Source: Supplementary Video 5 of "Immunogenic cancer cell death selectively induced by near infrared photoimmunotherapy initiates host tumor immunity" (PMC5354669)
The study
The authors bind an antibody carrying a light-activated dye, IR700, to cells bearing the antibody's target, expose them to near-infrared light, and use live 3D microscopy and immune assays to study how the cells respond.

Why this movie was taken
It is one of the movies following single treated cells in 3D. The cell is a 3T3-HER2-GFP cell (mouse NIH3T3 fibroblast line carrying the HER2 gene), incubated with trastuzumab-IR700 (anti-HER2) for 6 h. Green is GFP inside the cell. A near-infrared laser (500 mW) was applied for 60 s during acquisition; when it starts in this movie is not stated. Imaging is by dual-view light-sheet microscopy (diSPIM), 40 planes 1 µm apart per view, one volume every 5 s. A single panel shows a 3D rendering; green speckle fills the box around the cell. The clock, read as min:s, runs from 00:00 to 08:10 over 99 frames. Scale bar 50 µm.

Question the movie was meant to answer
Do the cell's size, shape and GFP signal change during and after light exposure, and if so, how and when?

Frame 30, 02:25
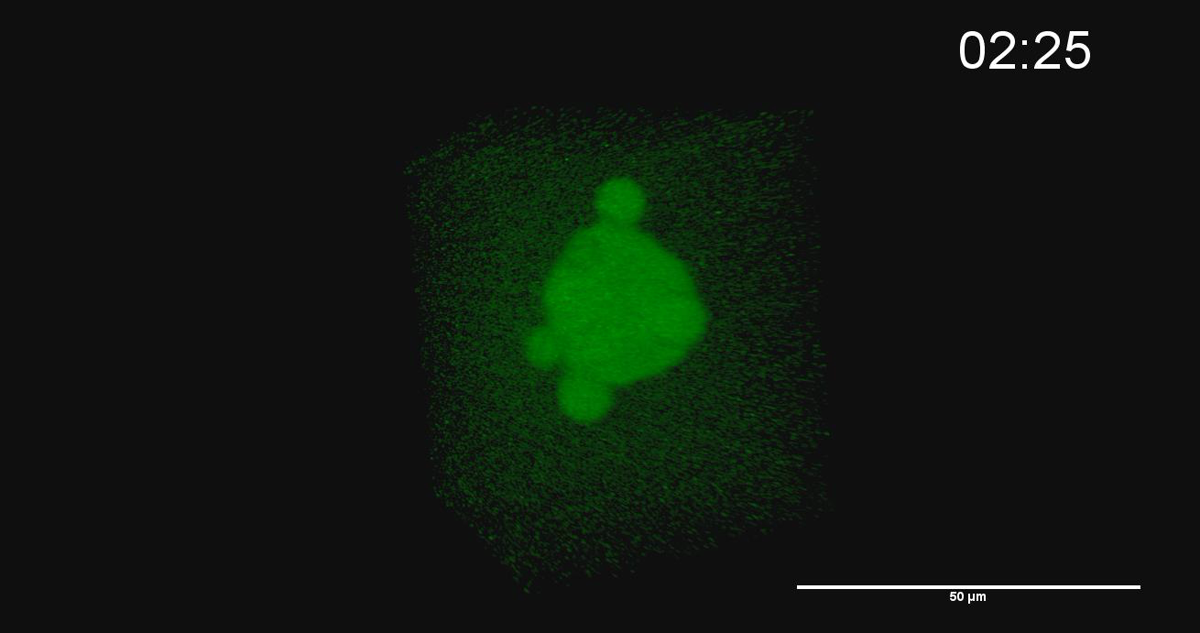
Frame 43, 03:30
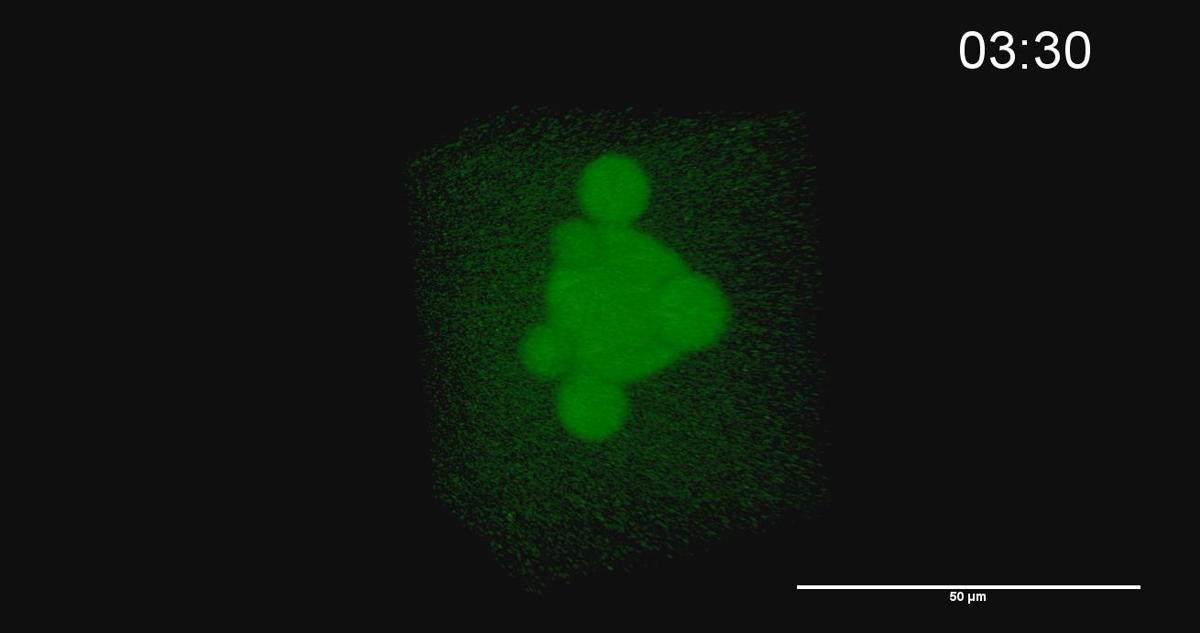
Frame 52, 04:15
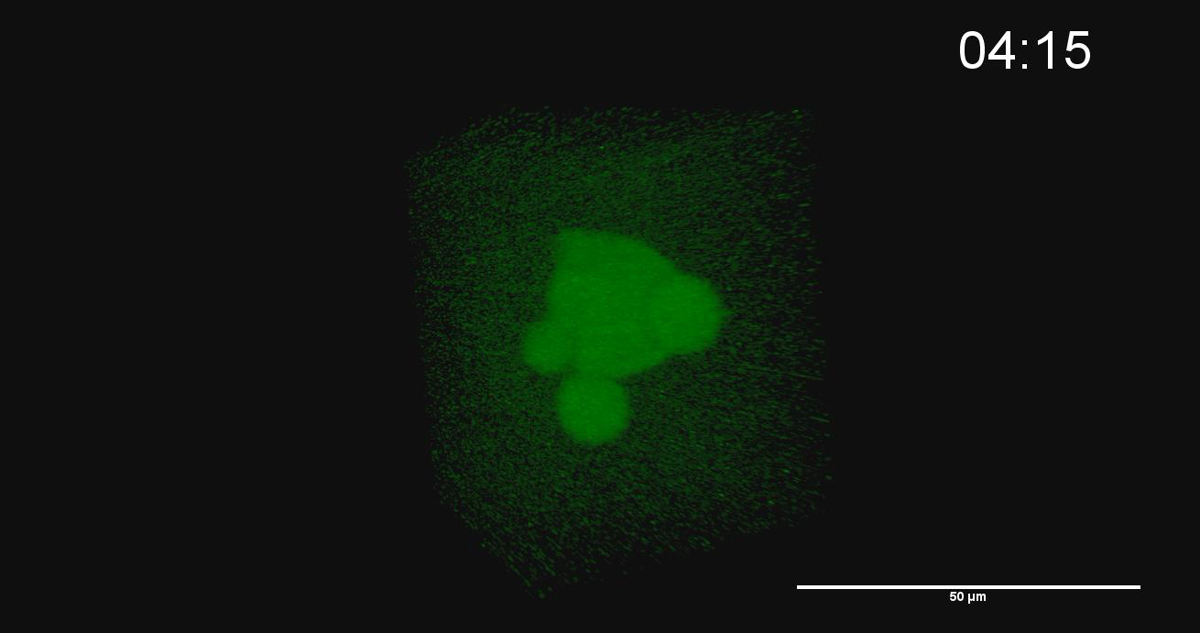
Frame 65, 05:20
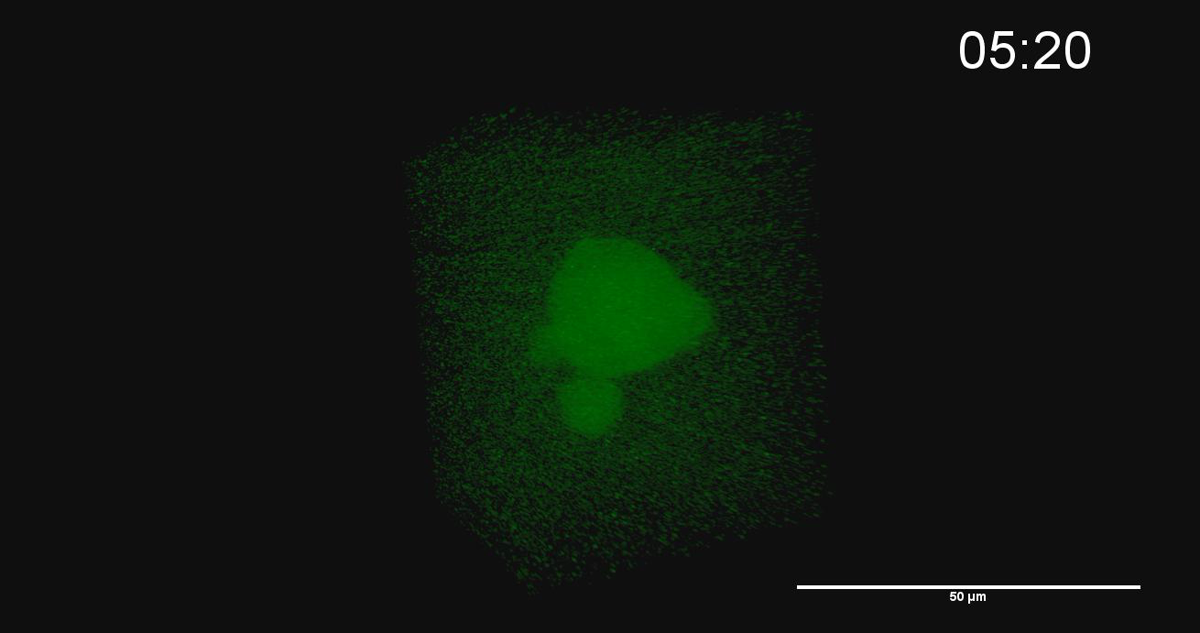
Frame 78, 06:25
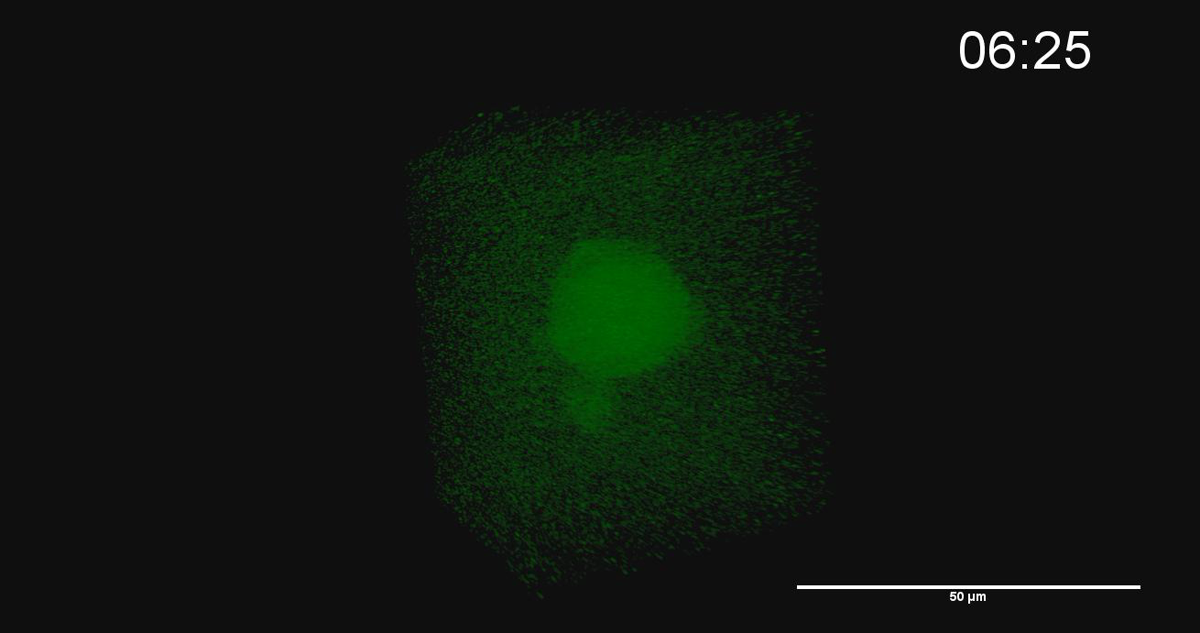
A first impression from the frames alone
One bleb's rupture coincides with a whole-cell switch from inflation to GFP loss. Seen: until 03:55 every bleb is stable or growing and sharply outlined. One bleb tears at 04:00-04:10, and the body shrinks. By 04:25-04:50 the bleb on the opposite flank, the small flank bleb and the bleb beneath the body have begun to dim or blur, although they lie far from the tear. None grows again. Inference: either the tear released the pressure that held all the blebs inflated, or the whole membrane crossed a damage threshold (pores wide enough for GFP) and the burst was only its first visible sign. A third option is that ion or calcium entry through the tear altered the distant membrane. The notes treat the rupture and the later leakage as successive stages and do not test whether they are coupled.

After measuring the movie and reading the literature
Leak beside one blister, others deflate together
In one light-damaged, swollen cell, a one-frame puff of fluorescent protein appears beside one membrane blister, and within about one 5-second frame the cell body and all four other blisters measured begin to shrink, then fade; whether the leak causes this was not tested.

What cannot be tested here comes first: whether the leak causes the distant changes. That needs bleb puncture, raw volumes from other burst cells, and permeability dyes. There is one burst event in one cell, and no other opened movie contains a burst GFP cell.

What is seen: a fibroblast damaged by light-activated antibody swells and grows round blebs. In frame 49 (04:00) a compact puff of GFP appears for one frame on the body's shoulder beside the base of the top bleb (68 against 48-50). That bleb disappears within three further frames. In frame 50, four of four other measured blebs step inward by more than in any pre-tear frame tested, at each of three thresholds, and the outline of the body with its remaining blebs falls 5.9% after near-continuous growth. Dimming follows from about frame 49 to 54. Two diSPIM movies without a burst show no comparable step.

The switch is not perfectly clean. Growth was already slowing; three of four blebs peaked at frames 46-48, and the right bleb retracted slightly in frame 49, the plume frame itself. At 5 s per volume, order within the interval is unresolved.

The shrinkage is best explained by mechanics: blebs open to a common pressurised cytoplasm vent through a tear, rapidly at first and then slowly. This is inferred, at about 70%.

The later GFP loss is less simple. If all GFP left through that tear, a distant bleb could not become dimmer than the cytoplasm it drains into. For about a minute the bottom and right blebs meet this, but later three of three large surviving blebs fall to 0.22-0.32 of starting brightness while rims hold 0.44-0.52, and the bottom bleb vanishes over frames 82-84. Either blebs became locally leaky, or projection through a shrinking sphere exaggerates the loss. The rendering cannot decide, and a membrane-wide threshold with the puff as its first sign remains a serious rival at about 25%. Calcium is untested. The persistent bright core may be GFP held in or around the nucleus; no marker confirms it.

The source paper already states that GFP falls dramatically after rupture, and Figure 1Ba plots volume collapse with GFP loss in individual burst cells. Local rupture sites are known for this therapy, and swelling before abrupt rupture is known in other lytic deaths. What remains is per-bleb timing in a single event: a modest case of expected pressure coupling, with an unresolved hint of later bleb-local leakage.

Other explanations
(1) Whole-membrane permeability threshold, plume as first visible sign (about 25%). For: blebs peak at frames 46-49, just before or at the plume, and later dim below the cytoplasm in 3 of 3. Against: does not itself predict a localised one-frame jet or the abrupt frame-50 step; absence of plumes elsewhere is weak evidence because slow diffuse leak could be invisible. (2) Ion or calcium entry through the tear as sole cause (about 3%): reversal within about 5 s leaves little time; not measured. (3) Independent bleb failures (about 1%): 4 of 4 blebs and the body step in the same interval. (4) Focus, drift, bleaching or display change (about 1%): four box regions stay within about 3 grey levels, although one left of the cell dips from 40.3 to 37.6 between frames 47 and 49 and partly recovers; two non-burst movies show no step.

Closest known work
Nearest: PMC5354669 (opened, source): same cells, whole-cell switch from swelling to GFP loss. Left as new: in 1 event, per-bleb timing, and the one-frame jet's position beside a bleb base. PMC5732807 (opened passages): same therapy, rupture is local at the peripheral adherent edge; passages read do not follow other blebs. PMC6294780 (opened passages): pyroptosis, swelling precedes sudden rupture and full protein permeability; no bleb coupling in passages read. PMC10987646 (opened passages): ferroptosis, bleb collapse and NINJ1-dependent rupture at hours, so timing between blebs is not resolved. PMC3217904 (opened passages): protein exit at discrete non-lethal membrane disruptions. PMC5709380 (opening of abstract only): modelling of blebbing under intracellular pressure.

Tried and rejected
Bleb brightness 'in step' with cytoplasm: withdrawn after; it crosses from above to below. An onset before the plume from the right bleb's outer-edge ROI (46.75-47.25) was set aside because the raw trace reads 106-109 through frame 49, but frame-49 retraction of that bleb is real at all three thresholds. Deviation-from-line z scores are inflated by slowing growth, so the comparison with pre-tear frame steps is the safer test. A travelling wave of onset (NW, right, left) is broken by the bottom bleb, the farthest. Core and lower-body hinge fits are unstable (39-57). Fitted decay times (49-221 s) depend on plateau and are not used. No halo was found beyond distant blebs, though the same maps find the plume; slow leak could be missed. Half-max edges are unreliable after about frame 80. Title-and-abstract searches found no bleb-by-bleb deflation study, which does not establish absence.

